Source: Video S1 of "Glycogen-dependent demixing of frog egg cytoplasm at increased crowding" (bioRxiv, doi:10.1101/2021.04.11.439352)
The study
The authors prepare undiluted cytoplasm from Xenopus eggs by centrifugal crushing, then selectively concentrate the large molecules (above about 25-30 kDa) by removing water and small molecules with dry Sephadex G-25 resin or a 30 kDa cut-off filter. They ask how raised crowding affects the physical state of the cytoplasm.

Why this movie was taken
It looks at the behaviour of extract crowded to 1.4x the normal level. The sample is cell-free, confined between coverslips and imaged immediately so that the spreading flow is seen. It is one panel of differential interference contrast (DIC) with a 20x objective; there is no fluorescent marker, and the grey relief reflects local differences in optical path (refractive index or thickness). The printed clock runs from 0 to 236 s, about 2 s per frame over 119 frames. Scale bar 200 µm. Which crowding method was used for this sample, and whether it contained Cytochalasin D (used in most extracts to block F-actin), is not stated.

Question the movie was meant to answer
What does the crowded extract look like as it spreads, and how do any features in it move or change shape over time?

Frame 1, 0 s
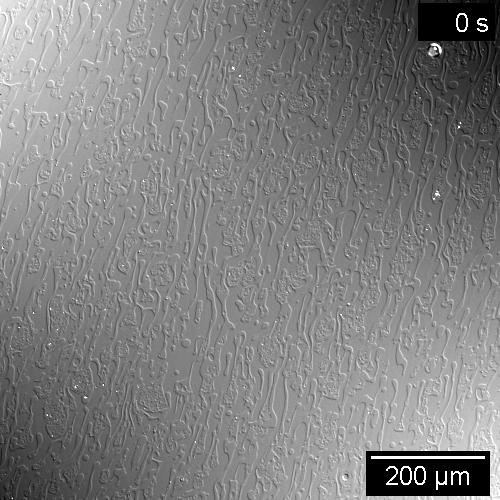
The system is undiluted Xenopus egg cytoplasm without cell boundaries: concentrated proteins, ribosomes and other large complexes in a watery cytosol, with mitochondria, ER-derived membranes and other small organelles. Such extracts normally remain metabolically active and mixed at fine scale, even while assembling spindles or nuclei. Here the large molecules have been concentrated to 1.4x while water and small solutes were removed, which strengthens excluded-volume and depletion effects. The experiment probes whether the cytoplasm stays mixed, gels, aggregates or separates into phases.

At this moment the crowded extract is already heterogeneous on scales far larger than any organelle. Smooth, optically even material is interrupted by sharply bounded strands, many roughly 10 µm wide and some 100 µm or longer, with rounded or bulbous ends, alongside small round bodies and patches of granular material. The shared alignment of the strands suggests that the spreading flow has stretched them, and their smooth outlines suggest fluid domains with interfacial tension, probably two cytoplasmic phases. The granular patches may be trapped organelles or finely dispersed droplets; DIC cannot identify their composition. Soft gel fragments or cytoskeletal bundles remain possible. If the domains are liquid, strands should retract, pinch or round up, and touching ones should fuse, as flow slackens.

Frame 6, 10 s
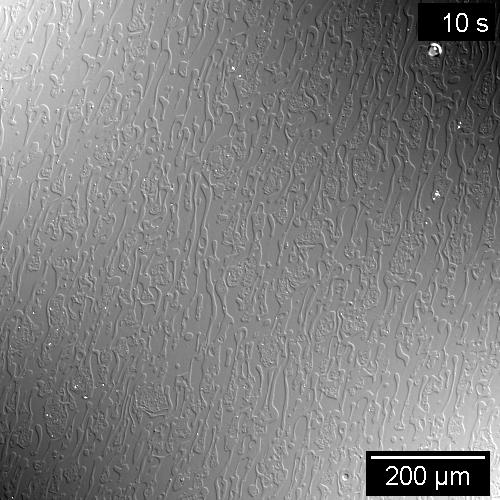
The crowded cytoplasm is flowing as mobile domains slide past held material, all in one direction along the strand axis. Moving domains travel at about 0.8 µm/s, the fastest near 1 µm/s, while most bright particles and the granular patches do not move, probably because they are held at the glass. Such a velocity difference shears the material between them, which would explain why the domains remain stretched and aligned.

Some domains nevertheless relax while they travel. One isolated, smooth-edged body in the lower half, just left of centre, shortens from about 43 to 33 µm in 10 s and grows plumper as it goes. Interfacial tension probably pulls in its ends, which suits a viscous liquid; elastic recoil of a soft gel is less likely but could also shorten it. I see no clear fusion or pinch-off yet. One refinement: many hairpin-shaped lines may be the edges of broader fingers, since DIC emphasises boundaries, so the earlier width estimate may not apply to every domain.

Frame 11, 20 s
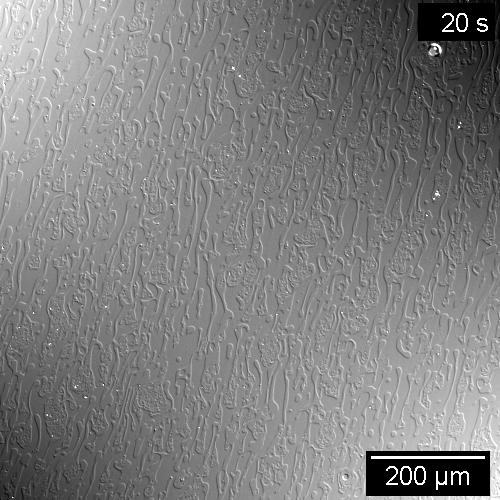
The crowded cytoplasm keeps flowing and shearing at an undiminished rate, with mobile domains covering about 8 µm in 10 s while granular patches and most bright particles stay put. One curved domain in the lower right half bends further into a J, and the large granular patch at lower left keeps its place as the strand-like contours along its lower edge disappear. Mobile material is probably sliding around a patch held at the glass. Such local deformation argues against one rigid, continuous gel.

Relaxation proceeds alongside the stretching. The isolated body left of centre in the lower half shortens further, from about 33 to 26 µm, and becomes a plump oval, as a viscous drop with interfacial tension would. Long strands do not do this. They are longer and often joined or held at one end, and continuing flow stretches them, so they should relax later than a short free body. The movement needs no motor activity; residual spreading flow is enough to explain it.

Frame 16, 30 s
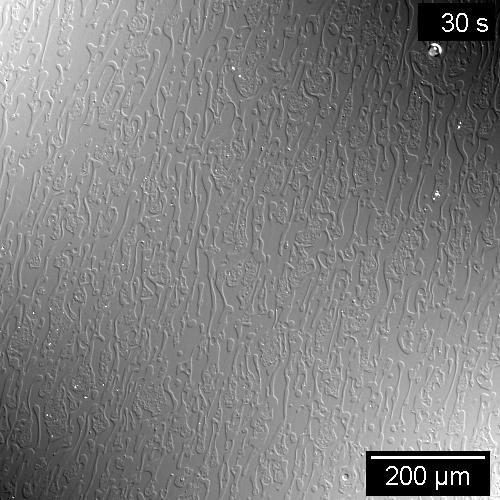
The crowded cytoplasm is still flowing at close to its first speed, about 0.8 µm/s for mobile domains, and it shears some domains while others relax. The J-shaped domain in the lower right half curls further, step by step, into a deep U with a second limb. Probably one part is held back while flow carries the rest, although a neighbouring boundary sliding against it could give the same outline.

Nearer the middle of the field, short free bodies are pulling in. The oval left of centre in the lower half continues to shorten, to about 24 µm, and another smooth domain just right of centre draws up its trailing tail faster than its front advances. In the upper left half, a small body meets a larger domain and the two appear to join into a forked outline, a likely but not perfectly clear fusion. These changes fit viscous liquid with interfacial tension better than soft gel. The large granular patch at lower left keeps its place with a less distinct border, suggesting a loose assembly that mobile material passes over or under.

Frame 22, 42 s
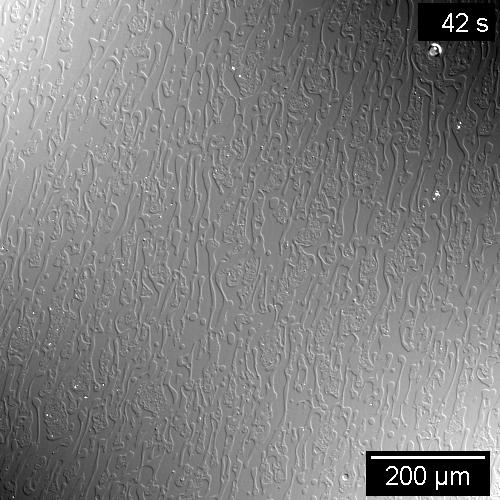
The crowded extract starts to slow, and its domains begin to break as well as relax. Mobile domains now travel at about 0.7 µm/s, slightly less than before, while most bright particles keep their positions. In the upper left half, the forked domain loses its tail: the thin rear section parts at about 34 s, and the remainder draws up into a compact, rounded body over the next few seconds. A stretched liquid thread would be expected to pinch and recoil like this under interfacial tension.

Two isolated domains near the middle support that reading. The oval left of centre in the lower half shortens to about 21 µm, and the tailed domain right of centre becomes nearly round once its tail has been drawn in. In the upper left, a broad hairpin loses definition along its limbs and leaves a shorter, hooked cap, which may be retraction or material moving out of focus. The U-shaped domain at lower right stays curved and is being drawn narrower. Long fingers have not beaded generally, so rapid rounding is so far confined to short, free pieces.

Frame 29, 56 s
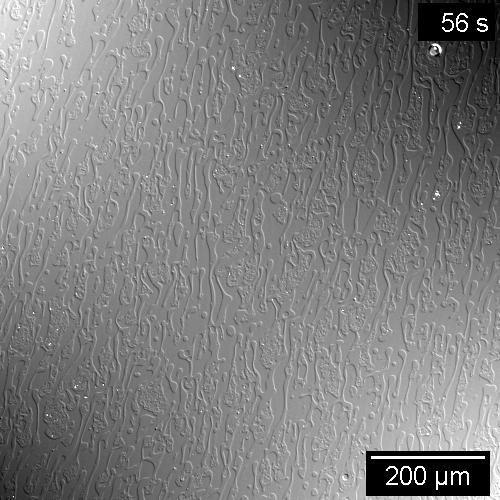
The crowded cytoplasm goes on slowing, to about 0.55-0.6 µm/s, as short domains finish relaxing between fingers that are still stretched. The isolated body left of centre in the lower half, several times longer than wide at the start, is now almost round and a little under 20 µm across. It rounded while being carried along, without anything visibly holding it, so interfacial tension on a viscous liquid is the simplest explanation. Its excess length fell by about two thirds every 20 s, which shows how slow this liquid is at that size.

In the upper left half, the front of a finger parts from its trailing section at about 50 s and closes into a rounded cup, a probable pinch-off. The U-shaped domain at lower right has been drawn into a longer, narrow V as its limbs come together, so flow still dominates there. One strand near the centre has a wavier outline without separating into droplets. Granular patches persist beside smooth material without visibly mixing into it.

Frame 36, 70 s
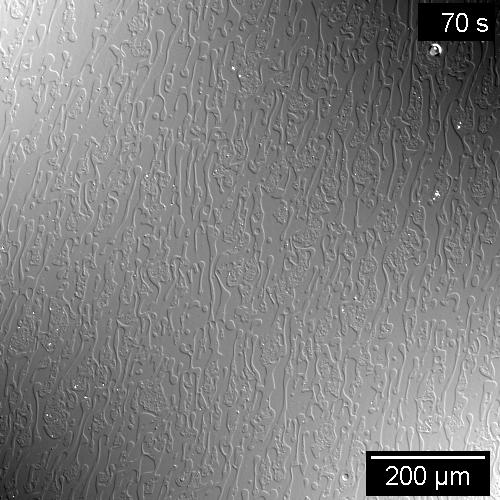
The crowded cytoplasm keeps flowing along the strand axis, but at about 0.55 µm/s its mobile domains are clearly slower than the first 0.8 µm/s, while most bright particles stay put. The spreading flow is probably running down as the gap fills, so shear opposes interfacial tension less than before.

In the upper left, two separate curved boundaries meet at about 65 s and join into one continuous S-shaped outline. Reconnection of two edges is what fusing liquid domains would do, although overlapping boundaries in the depth of the gap could look similar. Beside it, a bulb on a long stalk is carried forward as the stalk stretches thin. Many other domains travel with rounded caps and smooth edges intact. The wavy strand near the centre remains without clear breakup, and the narrow V at lower right is drawn out further. Granular patches stay distinct from smooth material.

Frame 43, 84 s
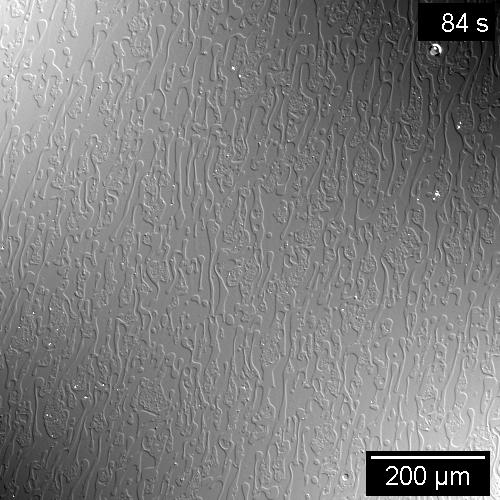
The crowded cytoplasm now shows a stretched thread breaking and its bulb rounding, as a viscous liquid should. In the upper left, the stalk behind a bulb becomes too thin to see at about 72-74 s, and the freed bulb, roughly 15 µm across, becomes more nearly round as it drifts on. Flow probably drew the stalk out until interfacial tension could cut it, though a tail leaving focus would look similar.

Beside it, the S-shaped boundary stays sharp and straightens step by step into the smooth edge of a broad finger. A kink made by joining two boundaries should relax this way, so the straightening supports an earlier fusion. Mobile domains advance at about 0.5 µm/s, and drag at the glass still spreads their speeds widely while most bright particles stay put; the slowing is now plain. The granular patch at lower left has a longer, tapering outline, so it is probably a deformable cluster being drawn out by flow around it, although passing boundaries could mimic this.

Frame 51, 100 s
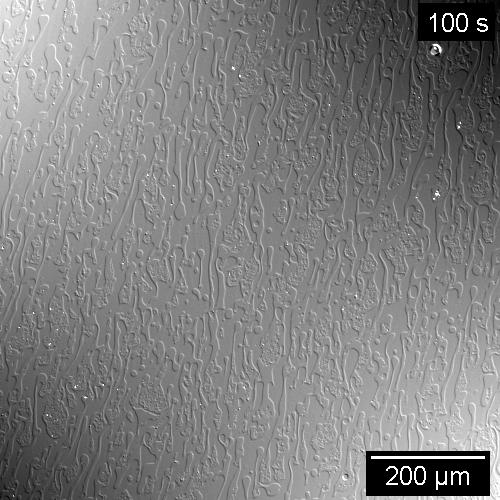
The crowded cytoplasm shows a strand end retracting like a liquid thread. In the upper left half, the tapered trailing end of one long strand draws in by about 15-20 µm over 16 s and swells into a smooth teardrop about 15 µm wide, joined to a narrower neck. It moves faster than the surrounding flow, now about 0.4-0.5 µm/s, so it is not merely being carried. Interfacial tension probably drives material from the thinning strand into a rounder end. A soft gel could recoil, but it would not so readily gather into a bulb.

Elsewhere stretching continues. In the upper left, the former S-shaped boundary goes on straightening beside the freed bulb, which is now nearly round. Most bright particles remain fixed, and granular patches stay distinct from smooth material. Because rounding is confined to free bodies and a few ends, relaxation still lags behind the stretching across most of the extract.

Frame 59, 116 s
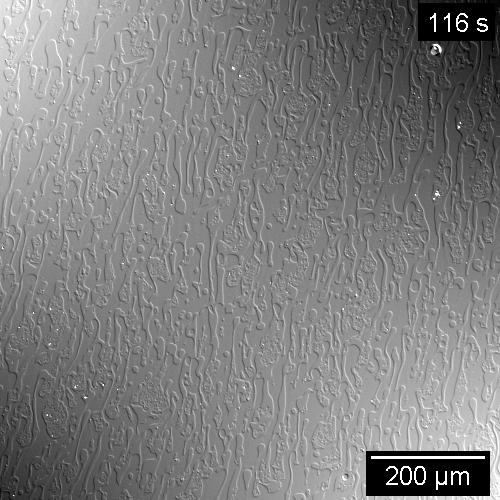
The crowded cytoplasm pinches off a clear droplet while the flow keeps weakening. In the lower half, left of centre, a bulb on a thin stalk parts from it at about 105 s and is round, roughly 14 µm across, only a few seconds later; a remnant of the stalk is left behind and shrinks. Necking, separation and quick rounding of the free piece are what interfacial tension does to a viscous liquid thread, and a soft gel would be unlikely to complete all three.

The teardrop in the upper left half keeps its width and moves about 9 µm forward, roughly with the flow, so its retraction relative to the surrounding material has slowed. Most tracked domains now move at 0.4-0.5 µm/s, the fastest somewhat above that, about half the early rate. Near the top left, a boundary beside a granular patch becomes a sharply bent, L-shaped outline. Mobile material is probably folding against a held cluster, where flow or pinning still outpaces smoothing by tension.

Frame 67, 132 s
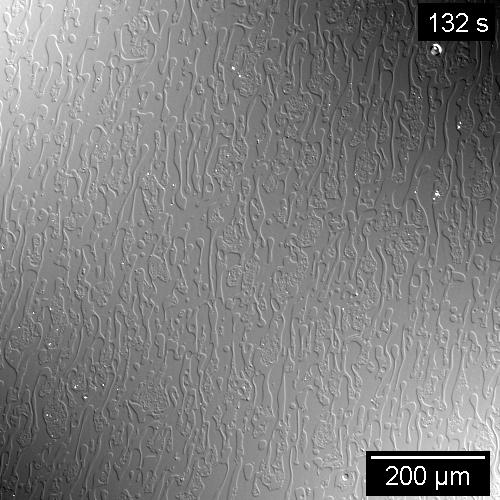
The crowded cytoplasm now has boundaries that rupture and reconnect as its flow fades to about 0.3-0.45 µm/s. In the upper left half, the thin wall between a looped domain and its neighbour opens at about 122 s, and their two caps merge into one broad, smooth cap with a V-shaped notch. This is a fusion of two liquid domains, completed within a few seconds once the wall gives way.

Left of centre, a domain with a tail tens of micrometres long is freed when the tail parts from the material behind it at about 130 s, and the loose tail begins to shorten. Near the top left, the L-shaped contour beside the granular patch opens into a smoother, U-shaped pocket, which interfacial tension may have rounded, though flow around a held cluster could do the same. The teardrop in the upper left half becomes more tapered without pinching off, so local pull still outpaces its rounding. A granular cluster left of centre gains a clearer smooth outline, so its particles may be confined within a domain.

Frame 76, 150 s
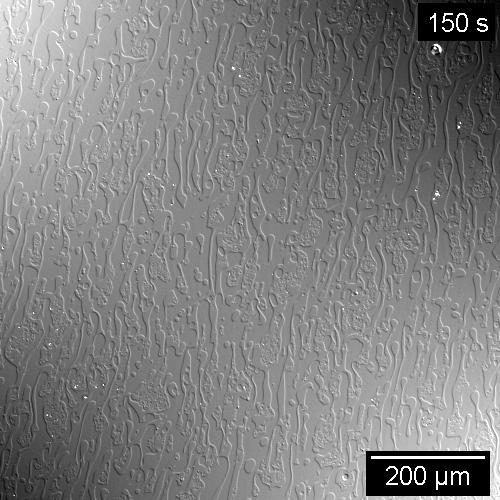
The crowded cytoplasm is losing its drive, with mobile domains down to about 0.2-0.4 µm/s, and freed pieces relax more visibly. Left of centre, the domain released from its tail pulls it in, shortening from about 42 to 35 µm while the head swells. No anchor is visible, so interfacial tension on a viscous liquid is the likely cause.

In the upper left half, the notch left by the earlier fusion closes off as a small round inclusion within the merged domain. Its relief is reversed compared with the free round bodies, so it is probably surrounding phase trapped inside the domain. Each phase can therefore form drops in the other, as expected of two immiscible liquids.

The teardrop nearby thins to a pointed end, so pull still outpaces rounding there. Boundaries are also draped around granular clusters: near the left edge in the lower half, and around the large patch at lower left, a smooth, tapering outline becomes clearer around grainy material. Organelles or fine droplets may be confined within a domain, or boundaries may snag on the clusters.

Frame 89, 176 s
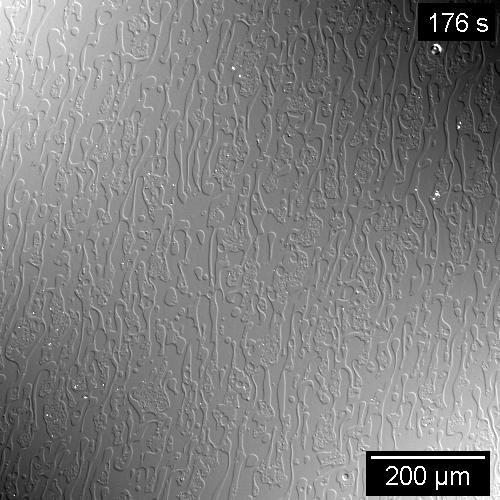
The crowded cytoplasm now fuses and rounds while its flow nearly stops, most mobile domains covering no more than a few micrometres in 26 s. Left of centre, two small bodies that had come into contact merge at about 150-156 s into one smooth body. In the upper left half, the round inclusion inside the merged domain opens to the surroundings at about 166 s, its edge joining the step-like boundary below. A second inclusion at the foot of a strand farther down also opens, at about 156-160 s. Such events on both sides of the interface are hard to obtain from soft gel pieces and favour two viscous liquids.

The tailed domain left of centre keeps shortening and is now a plump drop. The pointed strand end in the upper left half draws in by some 7-10 µm and begins to blunt, probably because the flow that stretched it has eased. Nearby, a free round body drifts close to a strand without yet fusing. Most long fingers and fixed particles persist, so coarsening is still local.

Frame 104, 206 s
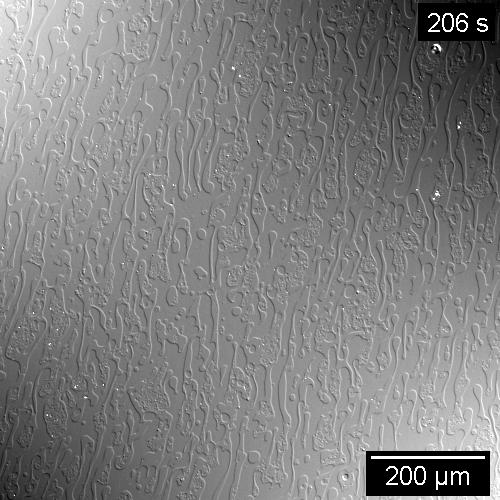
The crowded cytoplasm gives its clearest proof of liquid behaviour as the flow dies away. In the upper left half, a free round body about 10 µm across touches a strand and fuses with it at about 192 s: the wall between them opens within a few seconds, and the body spreads into a side bulge that flattens into the strand. Left of centre, a smaller body merges with a larger neighbour at about 196 s, passing through a notched double outline to a single smooth, elongated one. Interfacial tension on viscous liquid explains both; neither domain could be rigid.

The free drop left of centre also becomes nearly round, shortening from about 25 to 18 µm. Prominent fingertips now creep at roughly 0.1 µm/s or less, so spreading no longer opposes relaxation strongly. The strand end that shortened earlier now has a rounded cap. Most long fingers have not beaded, and a nearby arch keeps its step-like bend, so confinement, contact with the glass or viscosity holds many shapes. Granular patches persist without spreading into the smooth material.

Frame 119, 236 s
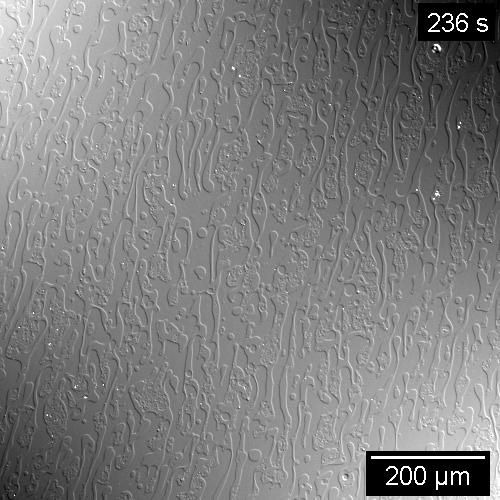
The crowded cytoplasm ends the movie almost at rest, with its two textures separate and most long domains still stretched. Tracked features now move at no more than about 0.06 µm/s, roughly half the previous rate, and fingertips shift by about 2 µm or less in 30 s. The spreading flow has essentially run down.

Relaxation goes on without it. Left of centre, the domain formed by the recent fusion loses its angular outline and rounds into a single body about 20 µm across, and the neighbouring free drop becomes rounder still. In the upper left half, the bulge left by the other fusion smooths into its strand. Shape change in nearly still material points to interfacial tension, not flow, as its cause.

Nearby long fingers neither bead nor clearly shorten, probably because confinement, contact with the glass or high viscosity slows them. Granular patches, including the large one at lower left, remain clustered beside smooth material. Overall, the movie shows two liquid cytoplasmic phases that deform, split, fuse and round; DIC cannot identify their contents, and some granular patches may still be gel-like.

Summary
Crowded egg cytoplasm behaved as two viscous liquid phases with sharp boundaries, carrying granular patches. Concentrating macromolecules strengthens excluded-volume and depletion effects, which probably drove demixing, but the domains were already present at 0 s, so their formation was not seen. Mobile domains all flowed the same way along the strand axis, past granular patches and bright particles that were mostly fixed, probably at the glass. Flow fell steadily, from about 0.8 µm/s in the first 30 s to 0.5 µm/s near 80 s and below 0.1 µm/s after about 200 s. Early shear stretched and bent domains, while short free ones rounded even in flow: one shortened from 43 µm to nearly round by 56 s. Threads split (about 34, 73, 105 and 130 s), and domains fused (about 122, 150-156, 192 and 196 s). Most long fingers remained, held by confinement, contact with the glass or slow relaxation.

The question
The movie answers it well. The extract contains aligned fingers, round bodies and persistent granular patches throughout 0-236 s. Its features deform under flow (the J to U bend, 10-30 s), split (a stalked bulb, 105 s), fuse (a free body with a strand, 192 s; two bodies, 196 s) and round (0-56, 130-206 and 206-236 s). Late rounding in almost still material points to interfacial tension. Small inclusions of reversed relief open into their surroundings (about 158 and 166 s), so both phases appear liquid. Granular patches may still be gel-like. Without a 1x control here, the movie cannot show that crowding caused the domains.

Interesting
1. Granular patches stayed in place while boundaries were draped around several of them (132-150 s). Organelles or fine droplets may partition into one phase and adhere to the glass. I am fairly sure of the persistence, but unsure of the contents and adhesion. Mitochondrial and ER dyes, with passivated coverslips, would test this.

2. Two free bodies, just under 20 µm across when round, each lost their excess length with a time constant near 20 s. That suggests a tension-to-viscosity ratio of about 0.5 µm/s, near the 1 µm/s order listed for P granules [PMC12289542]. It is a rough guess, since confinement and residual flow are ignored, and elasticity can distort such estimates [PMC12289542]. Bead microrheology and unconfined droplet fusion would test it.

3. One strand end swelled (84-100 s), was pulled to a point by 150 s and rounded again by 206 s. Competition between fading shear and tension would explain the reversal. My confidence is moderate, because pinning at the glass could also contribute. Stopping and restarting the flow, with different coatings and with or without Cytochalasin D, would separate tension, wetting and actin elasticity.

